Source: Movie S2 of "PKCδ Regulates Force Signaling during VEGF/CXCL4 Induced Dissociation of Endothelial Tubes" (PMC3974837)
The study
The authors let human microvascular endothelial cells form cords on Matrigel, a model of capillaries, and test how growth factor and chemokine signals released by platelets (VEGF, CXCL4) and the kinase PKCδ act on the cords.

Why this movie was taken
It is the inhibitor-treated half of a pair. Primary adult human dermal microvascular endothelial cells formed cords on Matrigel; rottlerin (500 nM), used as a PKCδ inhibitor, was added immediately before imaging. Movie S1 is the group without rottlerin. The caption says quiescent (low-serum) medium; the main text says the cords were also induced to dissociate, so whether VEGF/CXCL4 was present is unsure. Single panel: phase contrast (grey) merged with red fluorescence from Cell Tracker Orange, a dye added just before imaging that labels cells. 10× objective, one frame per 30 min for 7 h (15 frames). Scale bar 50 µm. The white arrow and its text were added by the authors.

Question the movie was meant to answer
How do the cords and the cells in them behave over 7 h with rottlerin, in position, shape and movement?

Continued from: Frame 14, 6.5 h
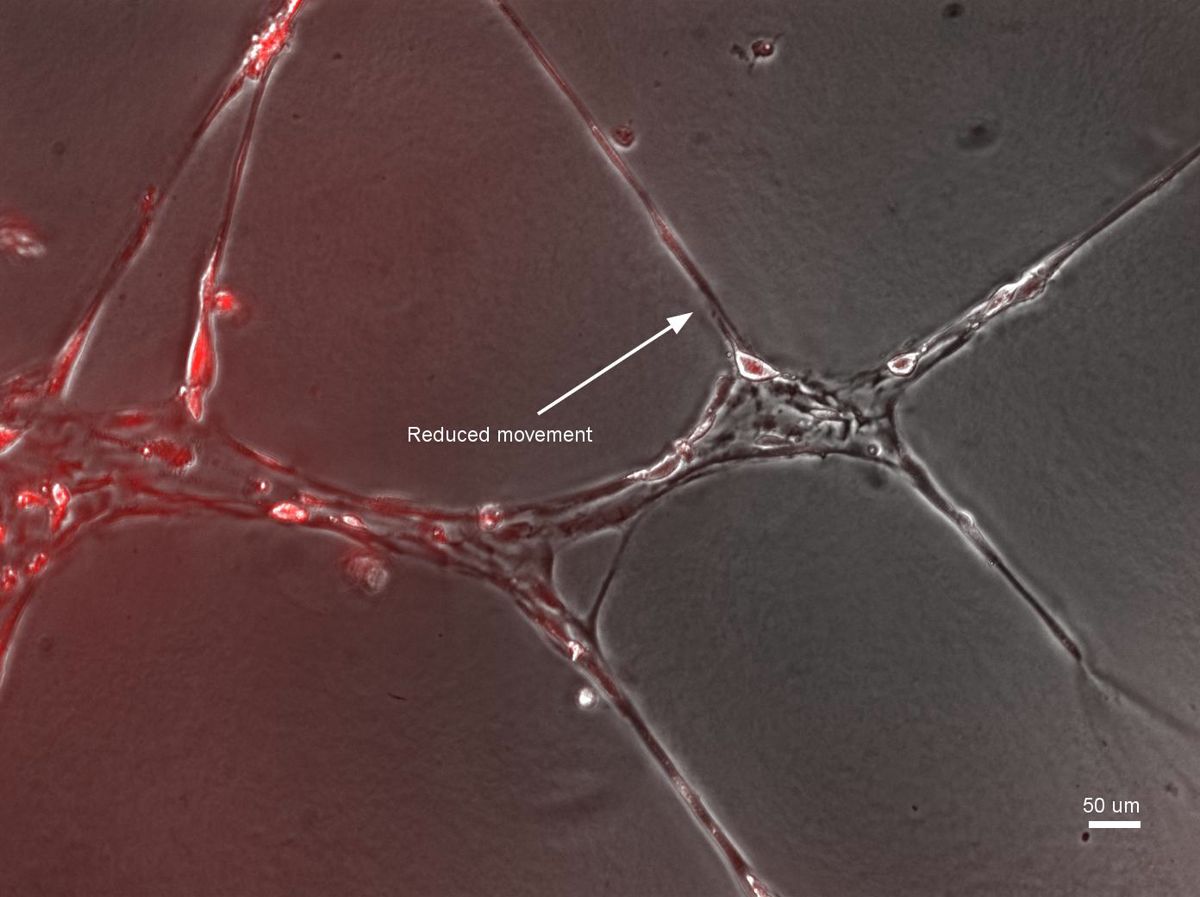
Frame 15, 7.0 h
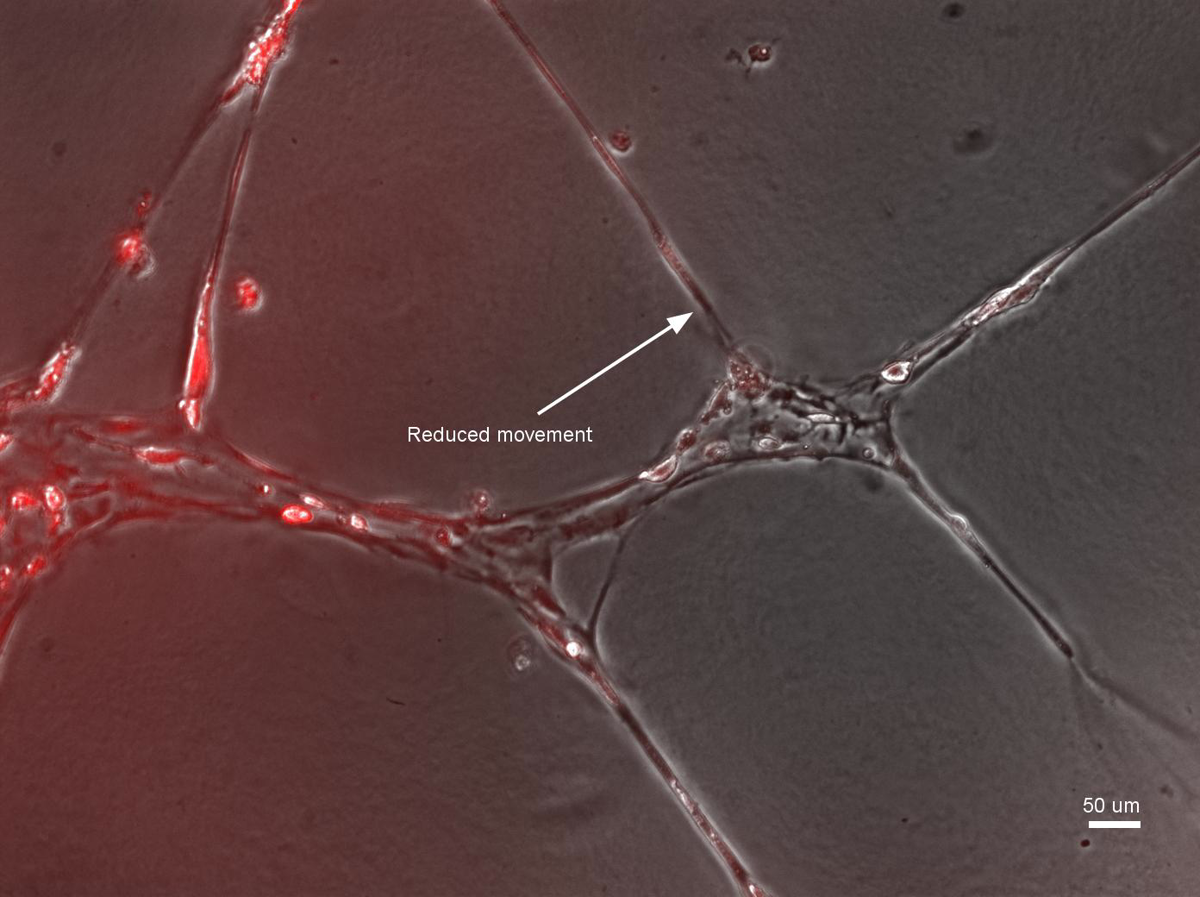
Cell collapse now reaches the base of the outer paired cord, which had stayed spread and taut, and this time the cord itself suffers. Its long basal cell, labelled with Cell Tracker, shrinks into a short beaded body, leaving only a faint strand beyond it. The link is probably weakening, though I cannot confirm a break. A blebbed, rounded body also lies over this cord farther along. It is out of focus and its dye image is offset from its outline, as for a loose body moving between exposures, and a similar one lay off to the side of the cord at 6.5 h. It has therefore probably drifted in rather than formed from a cord cell.

At the foot of the arrowed cord, the smooth compact cell blebs again, so smoothing there was a pause, not an endpoint, and more cells along that junction's margin are now beaded or oval. Elsewhere a beaded cell in the large junction becomes a smoother spindle. The round cell on the bridge's upper margin now sits blurred outside it, apparently lifting off. The labelled body that touched the inner paired cord at 6.5 h lies roughly 20 µm away, consistent with its being loose.

Once the shift of the whole field is allowed for, the junction and branch anchor move in by no more than about 5 µm, with the arrowed cord attached. Rottlerin thus did not abolish movement here. In the companion movie without it the cords also contract and the cells also collapse, so any reduction is one of degree.

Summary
Microvascular endothelial cells on Matrigel form a network in which actomyosin pull, cell-cell adhesion and grip on a soft matrix are probably in balance. From 0 to about 3 h in rottlerin, the cells kept pulling together and pulled the gel with them. The junction near the arrow retreated about 20 µm per hour, its cells packed closer, and its lower branch anchor moved inward from the first hour together with the gel around it. The gel between the cords shortened by about 0.7% per hour along its main axis over these hours and by about 0.3% per hour afterwards. Labelled cells where the paired cords meet were knobbly by 2.5 h; from 3.5 h cells at many sites blebbed and compacted, and some became refractile spheres (5.5 h). By 6.0 h two spheres had left their places, and loose blebbed bodies later lay beside the network. This sequence favours apoptosis or anoikis-like detachment, but there was no death marker. By 7.0 h the junction edge had retreated about 90-100 µm in all. The network mostly survived; at 7.0 h one paired cord was reduced to a faint strand beyond its collapsed basal cell.

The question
Partly answered. With rottlerin, the cords kept their connections, and the arrowed cord stayed attached from 0.0 to 7.0 h. It was not motionless: it moved about 20-30 µm sideways in all, more than half of it with the surrounding gel. The arrowed cord in Movie S1, without rottlerin, moved about 25-35 µm sideways, nearly all of it relative to its gel, so the authors' label is plausible for that cord. Movement as a whole was not abolished. Compaction is clear from 0.0, 2.0 and 4.0 h and slower by 5.5 and 7.0 h. The gel shortened by about 3% along its main axis over 7 h in both movies, with a somewhat smaller loss of area with rottlerin (about 2% against 4%). Cell shape changed from spread or elongated to blebbed, compact or round (4.0, 5.5 and 7.0 h), as it also did without rottlerin. One field per condition cannot separate a drug effect from differences in network geometry. Nor can any difference be assigned to PKCδ, because rottlerin also inhibits other kinases and uncouples mitochondria (PMC3056051), and whether VEGF/CXCL4 was present is unsure.

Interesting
First, cells collapsed one by one over several hours, and this does not need rottlerin. In Movie S1 rounding begins by 1.0-1.5 h, and about ten cells of one junction are blebbed or round by 3 h, against only a few sites here. Shared stress such as low serum, dye loading or crowding is a likelier cause; that rottlerin delays collapse is possible but rests on one pair. I am confident of the collapse and moderately confident of apoptosis. Annexin V and caspase-3/7 reporters with vehicle controls, a caspase inhibitor and PKCδ knockdown would separate these.

Second, cords may differ in tolerance to cell loss. The inner paired cord stayed continuous after its sphere left by 6.0 h, whereas its neighbour thinned to a faint strand as its basal cell collapsed at 7.0 h. Overlapping neighbours may carry the load; this is tentative, from two cords and one final frame. Laser ablation of single cells in cords of known cell number, with VE-cadherin imaging, would test it.

Third, the matrix yields before cell-cell adhesion. Specks in the gel just beyond the branch anchor moved about 60 µm inward over 7 h, against about 90 µm for the anchor itself, so most of its shift was gel deformation and only about 35 µm was the branch end pulling clear. Contractile cells remodelling a cell-Matrigel composite into a network is the mechanism proposed in other work (PMC6834294). Cutting the branch with a laser and watching beads in the gel would show whether this deformation springs back or is permanent.

